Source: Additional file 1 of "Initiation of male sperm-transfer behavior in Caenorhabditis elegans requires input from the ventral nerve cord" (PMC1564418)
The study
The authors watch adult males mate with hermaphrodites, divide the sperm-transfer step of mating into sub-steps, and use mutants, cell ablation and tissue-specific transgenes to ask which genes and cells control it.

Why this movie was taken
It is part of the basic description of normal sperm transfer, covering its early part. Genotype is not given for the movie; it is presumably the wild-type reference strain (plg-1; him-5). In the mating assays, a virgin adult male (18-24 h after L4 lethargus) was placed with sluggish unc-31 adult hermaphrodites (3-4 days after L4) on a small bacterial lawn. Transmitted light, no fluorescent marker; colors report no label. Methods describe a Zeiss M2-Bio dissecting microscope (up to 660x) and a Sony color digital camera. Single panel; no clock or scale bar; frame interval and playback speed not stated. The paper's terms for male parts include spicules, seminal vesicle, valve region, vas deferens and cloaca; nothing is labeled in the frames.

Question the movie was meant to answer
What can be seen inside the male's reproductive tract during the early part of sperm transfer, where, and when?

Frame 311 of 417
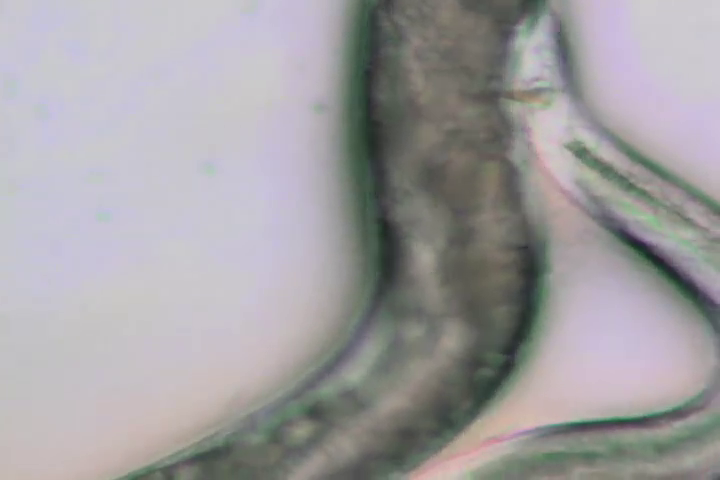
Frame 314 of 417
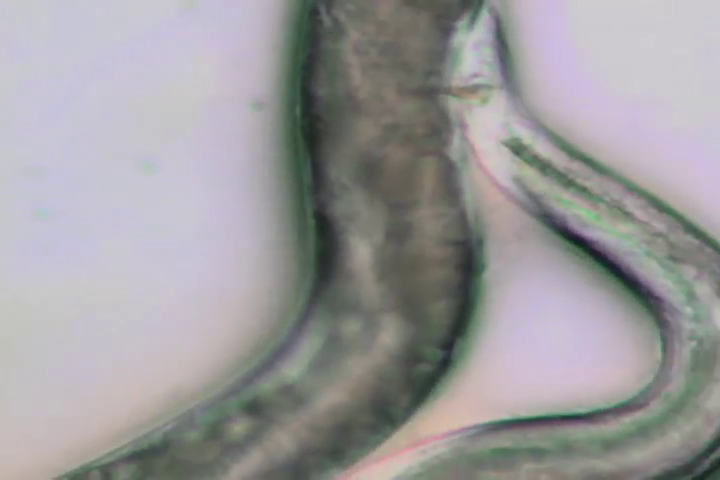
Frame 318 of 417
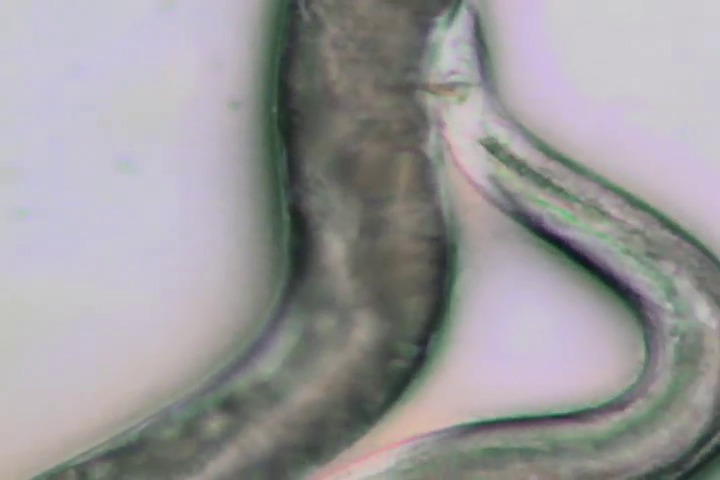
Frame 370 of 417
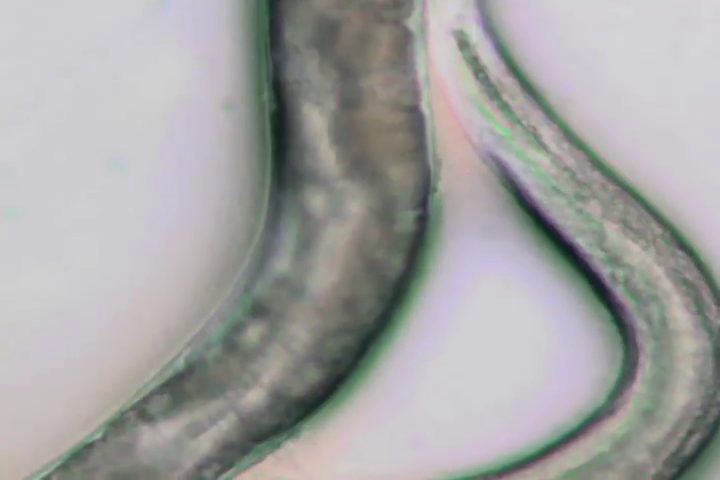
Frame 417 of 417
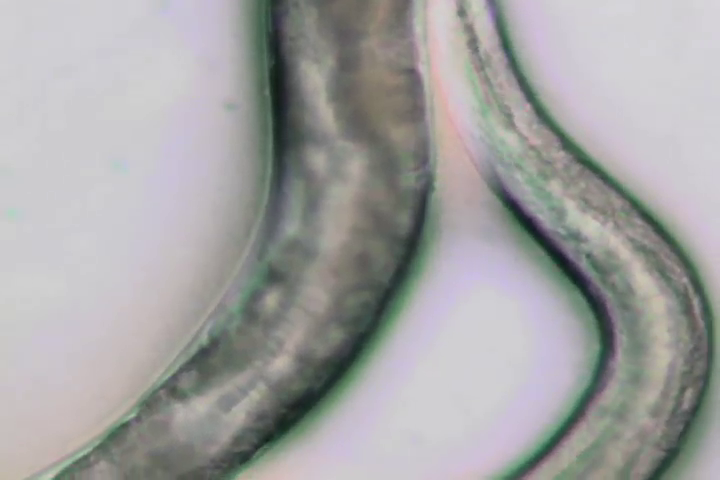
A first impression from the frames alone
A granular front runs tailward through the male tract while the adjacent gut barely moves. The sheets show the ventral layer smooth at 357 and coarse by 381-417. The frame-by-frame notes put the onset near 360, with a front moving about one male width per 13 frames and coming within about a width of the streak's end by about 390. The neighbouring gut stays nearly still, so the trunk being dragged does not explain it. In this species, spermatids pass the valve into the vas deferens at initiation, and this motion fits that step. Reading the material as sperm is inference, because no cell or valve is outlined.

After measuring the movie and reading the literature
Sperm flow through a mating worm's duct
In one mating male nematode, a dark front runs down the reproductive duct toward the tail while the gut beside it stays nearly still, which fits the start of sperm transfer that the movie was made to show.

What cannot be tested comes first: nothing here is labelled and no cell or valve is resolved, so calling the material sperm is inference. The front is one event in one male.

In Caenorhabditis elegans, a male stores spermatids in a seminal vesicle closed by a valve. After spicule insertion they run down the vas deferens to the cloaca. The first reader saw a granular front moving tailward in the male's ventral layer in the last 60 frames and read it as this step.

The front is real. With the male straightened and stabilised on gut granules, gut tracks are almost vertical while an oblique line crosses the ventral strip between about frames 361 and 390. An unguided search puts it at -4.5 px per frame (tailward), with none of 100 shuffles scoring as high; the superficial gut strip and the ventral strip before the event show no such front. The duct darkens behind it by about 20-25 grey levels.

I then asked whether matter moves or only an edge. With static texture removed, the layer behind the front moves tailward at 1 and later 2 px per frame while gut strips read +0.5. That supports transport, but at less than half the front's speed. During passage the same method reads only -0.5, and a deeper gut strip has a weak fast trace I cannot explain.

Three details of the first reading need correcting. The front takes about 16-17 frames per body width, not 13. The change is darkening; contrast does not rise consistently. And the stated onset and coarsening sit on steps at frames 360 and 380 that affect every strip and look like compression refreshes. The front is clear between those steps, and sharpness is stable.

Flow recurs in 1 of 2 other movies. In the release movie, 2 of 4 ventral strips move at -3.0 and -3.5 px per kept frame beside a gut at +0.5, and later windows read zero. The cessation movie shows no separate ventral motion, as a partial control.

The source paper defines initiation as sperm leaving the vesicle through the valve into the vas deferens, cites this file for it, and draws it in Figure 1B. Figures 4 and 6 locate the valve. Later papers describe the same passage and fluid released from the valve just ahead of sperm, so the edge may be fluid, sperm or both.

The observation is confirmed and its reading supported, but it is what the movie was made to show. Only an uncalibrated speed is added, so I score it low.

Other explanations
1. The leading edge is valve-cell seminal secretion with sperm right behind: about 35%, a variant within the best explanation. For: TRY-5::GFP leaves the valve, travels rapidly through the vas deferens and is immediately followed by sperm; the front is faster than its wake. Against: no test here separates fluid from cells.
2. Travelling wall contraction or lumen opening without transport: about 4%. For: the edge runs at -4.5 to -5 px/frame, the texture behind it at -1 to -2. Against: that texture does move tailward while the gut does not; darkening persists; the release movie shows flow; the paper saw no gross morphology change except sperm exit.
3. Focus change or codec refresh: about 2%. For: steps at 360 and 380. Against: they hit all strips at once, while the front is oblique, ventral and present between them; sharpness is stable.
4. Trunk dragged tailward: about 1%. Against: removed by registration to the gut, which reads 0 to +0.5 when the ventral strip reads -0.5 to -2.0.

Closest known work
Nearest: PMC1564418 (source; opened): same movie, step, route and direction. Left as new: only the pixel speed of the front and the slower wake, uncalibrated.
PMC4103683 (opened passages; LeBoeuf 2014): same passage from vesicle through valve to vas deferens, with valve calcium imaging and opening 6.9 +/- 1.5 s after insertion; differs in method.
PMC3989601 (opened passages): sperm move from vesicle through vas deferens, and stick there in sir-2.1 mutants; has a wild-type ejaculation video that I did not view.
PMC3219595 (opened passages; TRY-5): labelled seminal fluid released from vas deferens, then from valve, travelling rapidly, followed by sperm.
PMC3219610 (opened passages): commentary on those spurts.
PMC5295609 (not opened; listing only): defecation components in sperm transfer.

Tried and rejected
50 px block correlation mostly returned near zero ventrally because static texture dominates; removing static texture recovered the tailward wake. Texture contrast did not show smooth-to-coarse. A fast second front after 384 was not confirmed. The frame-order shuffle null was too weak to discriminate, as still gut also beats it. Additional file 3 as a negative control is limited by magnification and an imperfect edge trace. No conversion to micrometres or seconds was possible.

